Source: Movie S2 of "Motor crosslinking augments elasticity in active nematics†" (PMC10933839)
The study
The authors build active nematics from purified proteins, with no cells. Short (2 µm) actin filaments (rabbit muscle) are crowded by methylcellulose onto an oil-water interface and driven by synthetic motor clusters carrying three, four or eight Chara myosin XI heads. They vary ATP, head number and a passive crosslinker, and compare with models.

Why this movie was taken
It shows nematics driven by trimeric (three-head) clusters, used at 120 pM, at four ATP concentrations: A, 6 µM; B, 16 µM; C, 40 µM; D, 100 µM. Actin carries the dye TMR, shown in grey. Because excitation and dye are polarized, regions with filaments oriented vertically look brighter than those oriented horizontally. Spinning-disk confocal, one frame every 2 s, clock from 0 to 98 s. Scale bar 10 µm. All panels were recorded on the same day from the same protein stocks.

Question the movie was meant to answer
How do the structure and motion of the nematic compare across ATP concentrations with three-head motors?

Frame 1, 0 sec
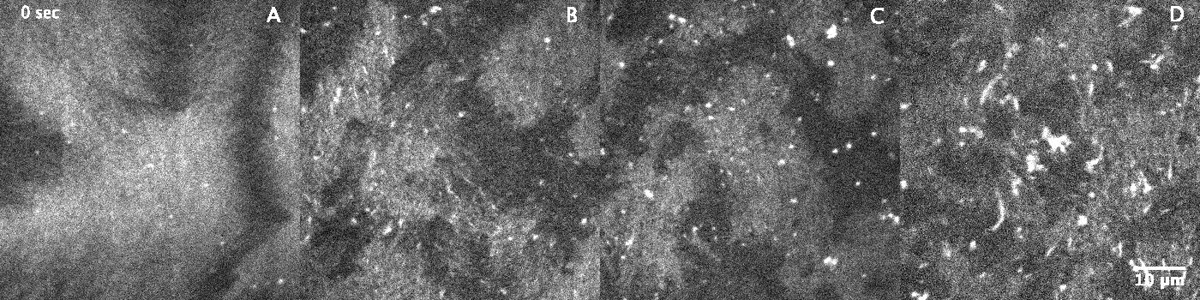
This is a cell-free active nematic: 2 µm actin filaments, pressed by methylcellulose crowding into a thin layer on an oil-water interface, pack side by side and share a local axis without a common polarity. Three-head myosin XI clusters can bridge neighbouring filaments and walk toward their barbed ends. Antiparallel pairs should then slide apart, an extensile stress that bends the aligned layer and creates defects, while actin's bending elasticity resists. ATP sets both stepping rate and attachment: from other work on myosins, scarce ATP leaves heads waiting in rigor, so clusters walk slowly but hold on and crosslink; plentiful ATP speeds stepping but lets a three-head cluster detach more readily. The experiment asks how this trade-off shapes structure and flow.

At 6 µM ATP, the filaments are aligned over tens of micrometres, with smooth shading broken by a narrow band and abrupt corners where orientation turns; the dark areas probably hold filaments lying horizontally, not gaps. At 16 and 40 µM, the domains are patchier with ragged borders. At 100 µM, large domains are hard to discern, and short, curved bright structures, probably filament bundles or aggregates, stand out. One frame cannot yet show which layers are flowing.

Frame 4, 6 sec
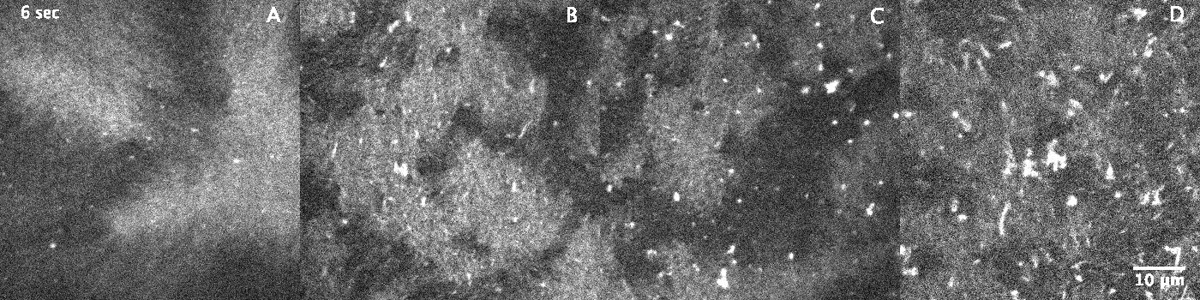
At 6 µM ATP the motors are driving a strong, coherent flow even though heads wait for nucleotide. A bright speck rides the layer about 17 µm in 6 s, close to 3 µm/s, and the dark wedge of differently oriented filaments advances at a similar pace. The corner above it moves more slowly, so this is not rigid drift. The left end of the bright region below the wedge retreats faster than the specks travel, so filaments there are probably turning as well as being carried. Long-held clusters probably couple neighbouring filaments, keeping domains broad.

At 16 µM, domains break and merge within single 2 s steps, too fast to track reliably. At 40 µM, the dark domain spreads while nearby specks creep in opposing directions at roughly 1–2 µm/s, suggesting weaker, local shear. At 100 µM, the large aggregate creeps only a few micrometres while thin bundles bend and rearrange, consistent with brief attachments transmitting little collective stress.

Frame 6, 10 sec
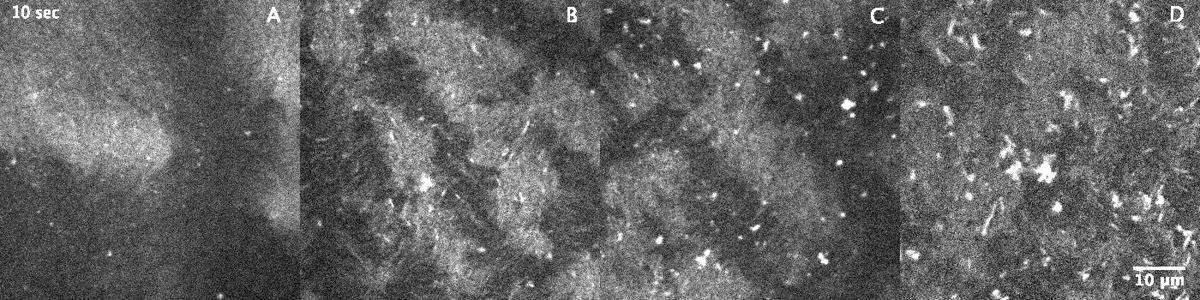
At 6 µM ATP, filament reorientation is outrunning transport. Specks travel about 10–11 µm in 4 s, still near 2.7 µm/s, while the tip of the bright domain beside the outer edge retreats about 30 µm, leaving a broad dark corridor. Flow alone cannot carry it that far, so sheared filaments there are probably rotating toward horizontal. The opposite domain ends bluntly, and specks outpace its front, so filaments probably turn as they cross it.

At 16 µM, one broad domain splits into oblique strips, although a bright aggregate moves only about 5 µm. Shorter-range bending is probably breaking up the alignment.

At 40 µM, a bright band now crosses the formerly dark domain. One aggregate appears to move near 3 µm/s, others about 1.3 µm/s in opposing directions, so my "weaker" shear was premature.

At 100 µM, aggregates creep about 3 µm and one curved bundle straightens, consistent with little sustained collective stress.

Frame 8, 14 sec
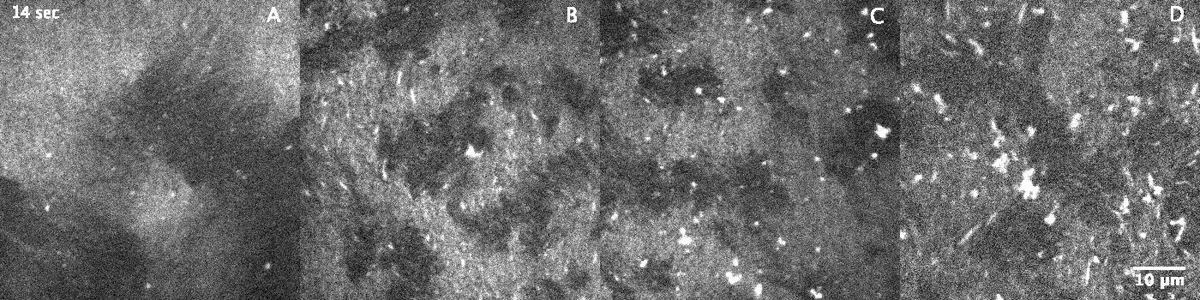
At 6 µM ATP, transport now explains more of the change: the blunt domain tip travels about 10 µm in 4 s, matching nearby specks at 2.4–3 µm/s. Behind it, a dark swath cuts the tip off, while oblique filaments and bright domains close the corridor's upstream end. The aligned layer is probably bending as it flows, not simply drifting.

At 16 µM, a dark domain about 20 µm wide assembles around an aggregate that moves about 7 µm in the last 2 s. Near-vertical bundles lie in the adjoining bright domain, supporting the orientation reading.

At 40 µM, the oblique band breaks into broad horizontal patches within 2 s while aggregates separate at 1–2 µm/s, so filaments there probably rotate faster than flow carries them.

At 100 µM, aggregates creep at about 1 µm/s, and one bundle lengthens from roughly 8 to 10 µm while tilting, perhaps by internal sliding. A faint domain some 15–20 µm across persists beside them, so filaments here still share a local axis, but the shading is only about half as strong as at the other ATP levels, suggesting weaker or less uniform alignment.

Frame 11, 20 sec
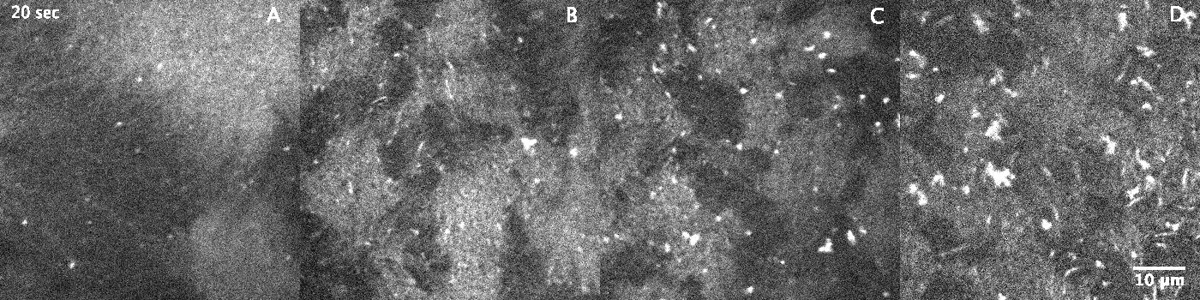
At 6 µM ATP, the nematic is stretching horizontally, which probably turns its filaments horizontal. Two specks that began one above the other become about 9 µm apart sideways while their vertical gap shrinks about 2 µm. The bright domain there darkens away, its border retreating at about 4.5 µm/s, faster than those specks move. Their flow then slows from roughly 2.6 to 1.3 µm/s, so the balance of driving and drag changes from place to place.

At 16 µM, an aggregate follows a curved path at 2–3.6 µm/s as oblique strips regroup into broad domains, so breakup is reversible.

At 40 µM, two aggregates travel together at about 3.2 µm/s past another that barely advances, doubling the separation to about 26 µm. A dark domain opens between them, suggesting local stretching again.

At 100 µM, the largest aggregate creeps about 6 µm while a neighbour hardly moves. The lengthened bundle shortens to roughly half, weakening my internal-sliding explanation; breakage or tilting out of focus is possible.

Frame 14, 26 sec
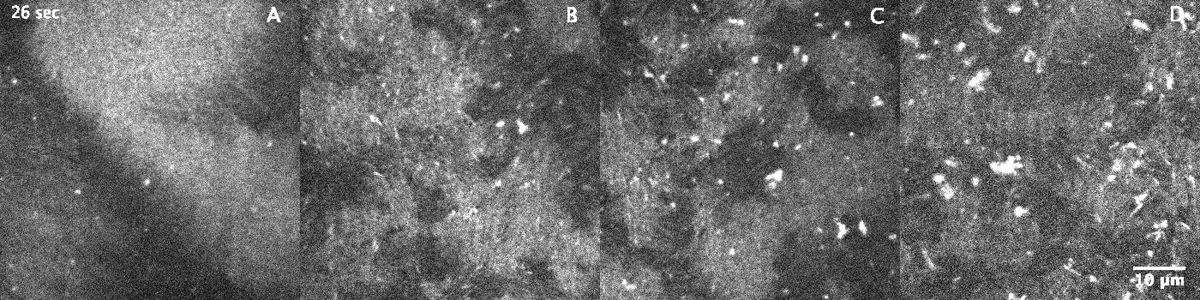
At 6 µM ATP, the flow that had slowed picks up again: a speck on the bright domain's lower edge travels at 3.2–3.6 µm/s, and the border keeps pace with it, so transport carries this edge. Filaments beyond it brighten too, leaving an oblique dark band. Across the domain, another speck slows and reverses near 1 µm/s while a dark wedge spreads past it, suggesting filament rotation there.

At 16 µM, two aggregates pass within 5 µm of each other, showing steep local shear as domains merge and are cut again.

At 40 µM, one aggregate accelerates from 2.7 to 4 µm/s toward a nearly stationary pair, shrinking their gap from 26 to about 17 µm; local stretching has given way to convergence.

At 100 µM, two aggregates double their vertical separation to about 18 µm while flanking ones converge horizontally at about 1 µm/s each. This coordinated stretching means I understated collective stress here: the layer still flows in an organized way, only slowly.

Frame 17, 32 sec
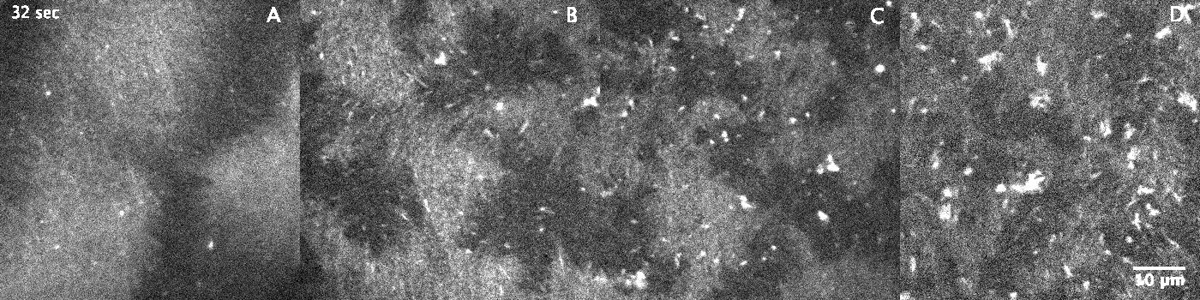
At 6 µM ATP, the aligned layer is bending faster than it flows. Three specks travel at 1.6–3.4 µm/s, and the two slower ones swing from downward to sideways, the outer one then upward. The bright domain's tip retreats at roughly 6–8 µm/s, so filament rotation has overtaken the transport I saw there. Filaments beside it brighten and join the upper domain, while a dark lane cuts off the remaining wedge.

At 16 µM, one aggregate follows a 22 µm arc at 3–4.5 µm/s, as fast as flow at 6 µM. Smaller domains therefore do not mean slower flow.

At 40 µM, the paired aggregates are pulled from about 4 to 15 µm apart as another passes above in the opposite direction. Convergence has become stretching and shear.

At 100 µM, one aggregate climbs while neighbours about 10 µm away descend at roughly 1.4 µm/s. The large aggregate meets a smaller one coming from below. Flow stays organized but slow; ready detachment of three-head clusters could explain this, but nothing here reports attachment.

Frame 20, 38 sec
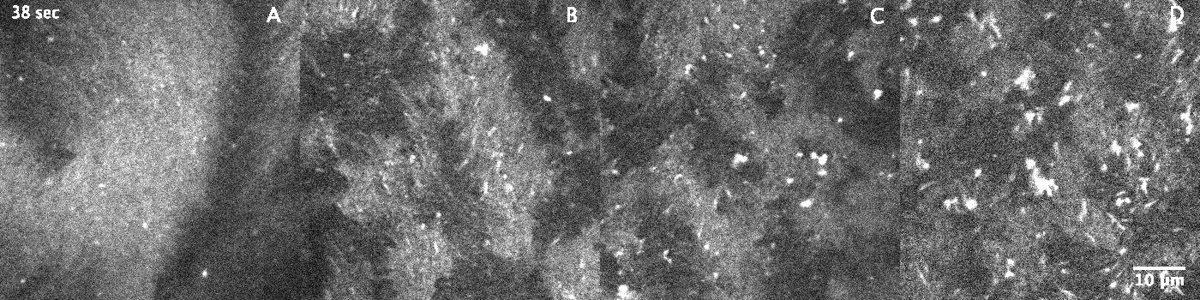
At 6 µM ATP, filaments at the domain edges keep turning while parts of the flow slow. The cut-off wedge recedes at about 4–5 µm/s, leaving only a sliver after 4 s and none by 6 s, although the bright speck beside it slows from 1.4 to 0.7 µm/s. A broad, smoothly curved domain remains, bordered by a continuous dark band. On its other side, a dark notch advances near 4 µm/s past specks moving at 2–2.7 µm/s; it may be a comet-shaped defect.

At 16 µM, one aggregate moves at 1, then 3, then 0.8 µm/s as domains regroup. Oblique bundles end up forming a V around a dark core, perhaps another defect.

At 40 µM, one aggregate slows from 3.6 to 1 µm/s, while two others draw from about 10 to 6 µm apart, then part again to 9 µm, so convergence quickly reverses.

At 100 µM, two neighbouring aggregate pairs turn about 70–90° in the same sense, and aggregates above them move sideways faster, near 1.2 µm/s. This shared rotation points to shear in the layer, supporting slow but collective stress.

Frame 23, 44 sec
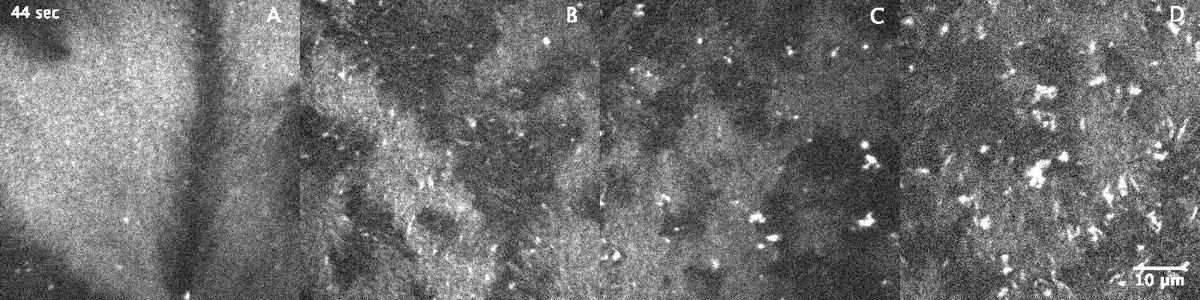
At 6 µM ATP, flow now carries the dark notch instead of orientation outrunning transport. Its tip accelerates from about 2.7 to 4 µm/s while a speck beside it stays roughly 5 µm away; nothing here shows the self-propulsion that would have supported my comet-shaped defect. Meanwhile, the bordering dark band swings upright and filaments beyond it brighten, probably rotating toward vertical.

At 16 µM, two aggregates about 16 µm apart travel together near 2 µm/s for 4 s while domains around them split and the V disappears. Local flow can therefore be coherent although alignment is short-ranged.

At 40 µM, two aggregates separate from about 9 to 24 µm, mostly sideways, while another closes on one of them from 15 to 5 µm. A broad dark domain opens between the separating pair, supporting stretching that turns filaments horizontal.

At 100 µM, the largest aggregate barely moves, but two others move apart vertically from about 6 to 14 µm, again showing slow, local stretching.

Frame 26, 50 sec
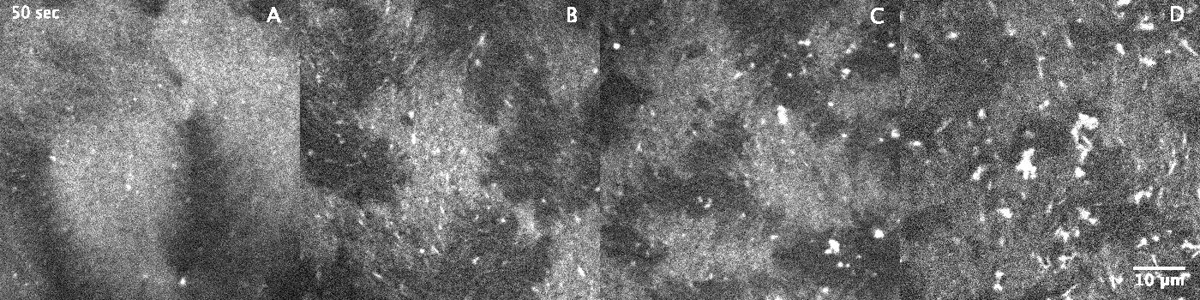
[clock 50 sec] At 6 µM ATP, the upright dark band breaks as the vertically aligned domains on either side join across it. Within 2 s, its blunt lower remnant retreats at about 3.5 µm/s, while a speck near its base creeps the other way at 0.5 µm/s, so bulk drift is an unlikely cause. In other active nematics, sharply bent walls relieve bending by unzipping into defect pairs; that probably happens here.

At 16 µM, an aggregate speeds from about 1 to 3 µm/s, then slows while domains regroup around it.

At 40 µM, the stretching axis turns. Two aggregates that were nearly level become about 25 µm apart vertically as a bright domain fills the space between them. One turns from horizontal to upright, supporting filament reorientation with the flow.

At 100 µM, the largest aggregate and a looped neighbour turn about 60° around each other while staying 12–13 µm apart, consistent with slow, rotational flow.

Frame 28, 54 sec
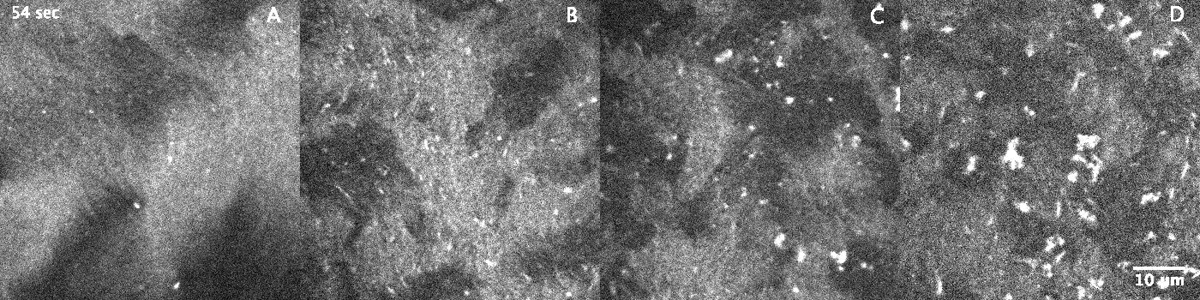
At 6 µM ATP, the layer is moving at its fastest rate yet and swirling. The speck at the outer dark domain's tip moves 4.4–4.8 µm/s, and the tip keeps pace, so transport carries this front. Between the two dark domains, another speck climbs the opposite way at 2–3 µm/s. The line joining the two specks turns by about 75° as the upright dark band becomes oblique, so local shear is probably rotating its filaments. The unzipped wall's blunt remnant withdraws steadily at about 4.3 µm/s while the speck near its base barely moves, strengthening the case for unzipping.

At 16 µM, bright domains join around a dark patch, although the nearby aggregate slows from 1.2 to about 0.4 µm/s.

At 40 µM, the upright aggregate pulls away at nearly 5 µm/s, then slows to about 3.3 µm/s as it tilts back toward horizontal. Its separation from a slow aggregate grows from 27 to 45 µm as darkness opens between them, renewed stretching.

At 100 µM, the largest aggregate and its looped neighbour drift in opposite vertical directions below 1 µm/s, continuing slow shear.

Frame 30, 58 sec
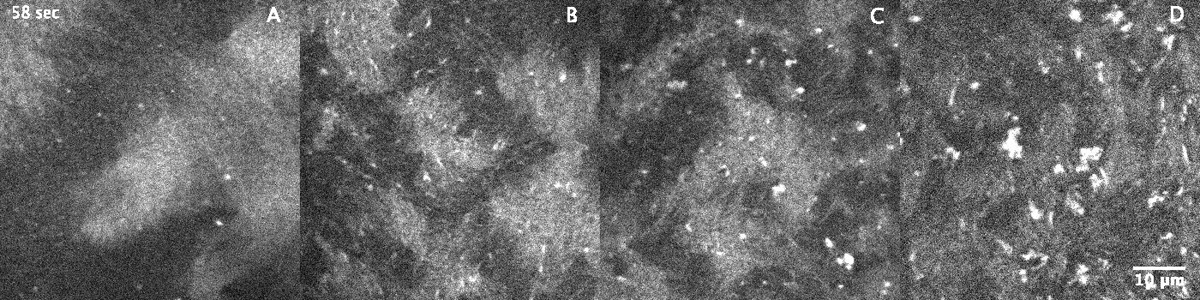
At 6 µM ATP, one dark front is still carried by flow while filament reorientation reshapes the domain beside it. The speck at the front speeds from about 3.3 to 5 µm/s and the dark tip keeps pace. The neighbouring bright domain narrows into an oblique tongue whose end then retreats about 17 µm in 2 s. That outruns even the fastest specks, so filaments there are probably rotating toward horizontal as the dark regions join around it. The unzipping wall's remnant has nearly vanished.

At 16 µM, a broad bright domain is cut into islands by oblique dark bands within 2 s.

At 40 µM, stretching has paused: the fast and slow aggregates stay 45–47 µm apart as the line between them turns about 15°. Bright filaments fill much of the dark domain between them, so the stretched alignment did not last.

At 100 µM, the largest aggregate and two neighbours spread apart, from about 9 to 12 and 10 to 13 µm, each moving at roughly 0.5–1 µm/s. Flow remains slow but coordinated.

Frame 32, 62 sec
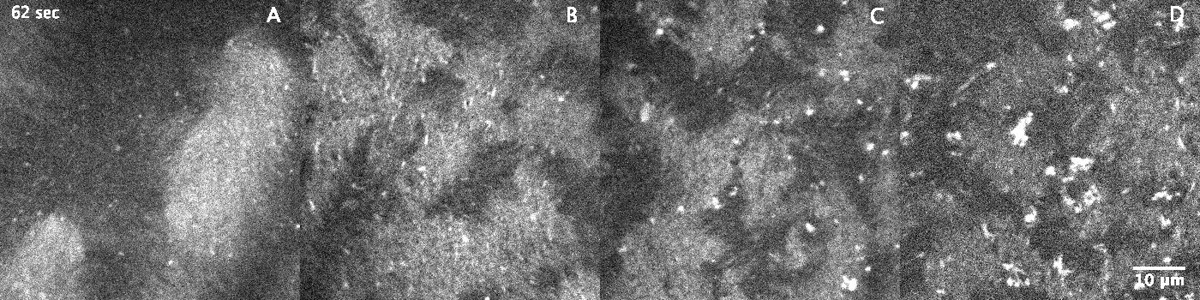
At 6 µM ATP, the layer is reaching its fastest speeds yet while transport catches up with reorientation. The outer speck travels at about 6 µm/s before leaving view, and another holds near 4.2 µm/s. The bright tongue's end retreats at roughly 5, then 3 µm/s, so flow could now carry much of it. Its axis also swings more upright, and it is cut off from the upper edge as filaments around it probably turn horizontal. A new bright domain advances upward at about 5 µm/s; without a trackable speck, its mechanism is uncertain.

At 16 µM, the bright islands rejoin within 2 s, leaving oblique dark gaps.

At 40 µM, stretching resumes weakly: the aggregates separate from about 48 to 52 µm. The faster one slows from 2.4 to 1.7 µm/s and turns from horizontal to upright, again indicating local rotation.

At 100 µM, spreading reverses: the largest aggregate and a neighbour approach from about 15 to 13 µm, and two others meet below them. A straight bundle tilts about 45° and dims, consistent with polarized excitation.

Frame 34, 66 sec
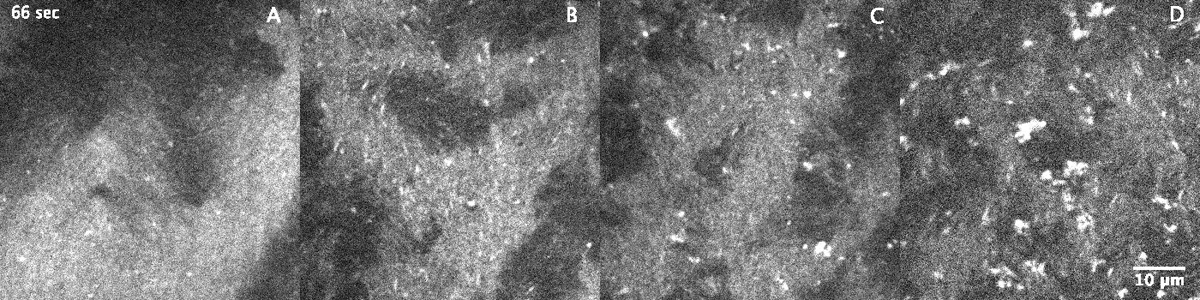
At 6 µM ATP, transport and filament rotation together rebuild a broad, vertically aligned domain. The new bright domain's tip climbs steadily at about 4.4 µm/s, and two specks inside it probably rise near 3.4 µm/s, so flow carries most of the advance I called uncertain. The dark corridor between the bright domains closes from below within 2 s. Three specks crossing it slow from 2.2–2.8 to about 2 µm/s, and the lower two keep nearly constant spacing, so filaments there probably turn as defects or walls clear, without being strongly stretched. One trapped dark patch shrinks to half its width.

At 16 µM, bright domains merge around a dark island about 20 µm wide, showing that alignment can briefly become long-ranged.

At 40 µM, stretching reverses: the aggregate pair converges from about 52 to 37 µm. The slower one surges at 3.7 µm/s, then nearly stalls, as the upright one tilts and brightness fills between them.

At 100 µM, the largest aggregate and its neighbour approach from 13 to 11.5 µm while the looped one pulls away below, so slow stretching continues.

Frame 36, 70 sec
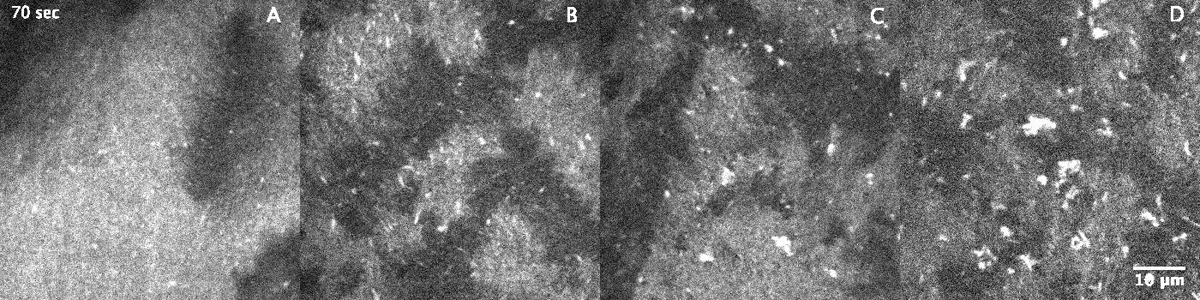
At 6 µM ATP, shear is reshaping the layer: its upper part flows sideways faster than the part below, while the vertically aligned domain expands. The three corridor specks first move at about 3.1, 2.4 and 1.7 µm/s from top to bottom, then slow to 2.6, 1.3 and nearly zero. Their outer pair spreads from about 14 to 19 µm, so the corridor I called weakly stretched is now being extended. The dark band leans over with this shear while its lower tip barely moves. The bright front climbs mostly at 3–4 µm/s while specks inside the domain rise at 3–4.5 µm/s, so flow can carry most of its advance. Only beside the corridor does it jump faster in the first 2 s, where filaments are probably also rotating upright.

At 16 µM, the merged domain breaks into islands within 4 s, so long-range alignment was short-lived.

At 40 µM, the aggregate pair keeps converging, from about 38 to 17 µm, as both speed up, while a dark domain spreads above them.

At 100 µM, the looped aggregate descends near 1 µm/s, widening its gap from a nearly stationary neighbour from 10 to 14 µm. A bundle elsewhere turns upright, consistent with slow vertical stretching.

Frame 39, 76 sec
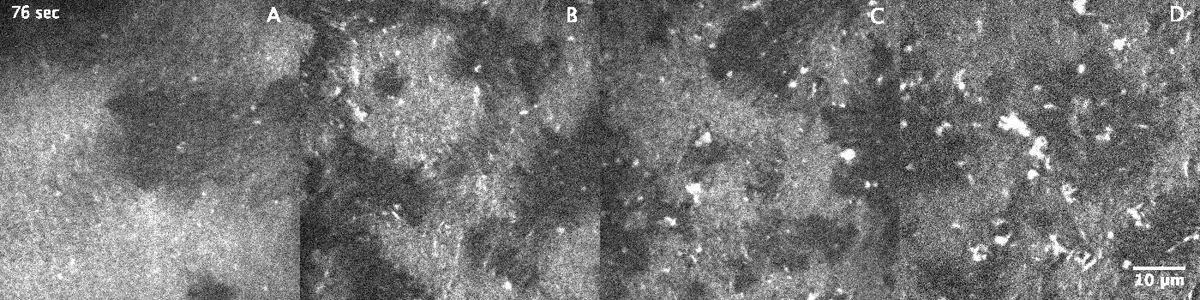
At 6 µM ATP, filament rotation reshapes the leaning dark band while flow carries it. Its upper end withdraws about 11 µm in the first 2 s, at right angles to a speck inside moving sideways at 2–3 µm/s, so filaments there probably turn upright. The remnant then broadens sideways and its tip advances at about 3 µm/s, slightly faster than the speck, suggesting transport plus rotation toward horizontal at the front. The outer domain's border also swings from oblique to nearly level.

At 16 µM, a dark domain about 25 µm wide assembles, then is partly replaced by a bright one within 2 s, again showing brief long-range alignment.

At 40 µM, convergence ends in shared motion: a fast aggregate closes on two others, from 17 to 11 and 15 to 7 µm, then all travel together near 2 µm/s.

At 100 µM, vertical stretching strengthens: the largest aggregate's neighbour climbs while the looped one sinks and opens out, widening their gap from about 13 to 21 µm as flanking aggregates close in, so slow flow remains collective.

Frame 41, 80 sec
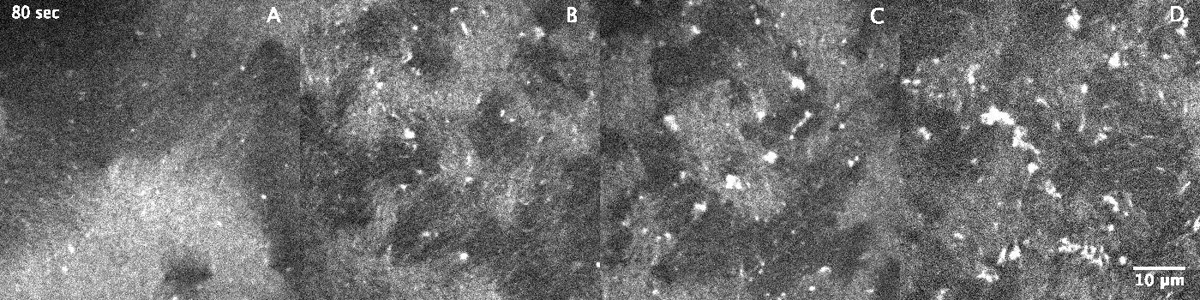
At 6 µM ATP, the layer stretches sideways and its filaments probably turn toward horizontal. Two specks moving the same way at 2.5 and 1.5–1.9 µm/s separate from about 7 to 12 µm as the bright domain around them darkens. The dark front withdraws that domain's edge at about 6, then 4 µm/s, so rotation adds to transport. The front's lower tip moves at 2–3 µm/s with a nearby speck, carried by flow. A new upright dark lane, possibly flowing in from outside view, borders the remaining domain.

At 16 µM, aggregates pass in opposite directions, both near 2.5 µm/s, as oblique strips loop around a bright island, then break it up.

At 40 µM, shared motion gives way to shear: aggregates once about 10 µm apart separate to 16 µm while the fast one, briefly 5 µm/s, closes on one of them from about 30 to 9 µm.

At 100 µM, vertical stretching continues: the largest aggregate and one below it part from about 26 to 31 µm as a flanking one moves inward at about 1 µm/s.

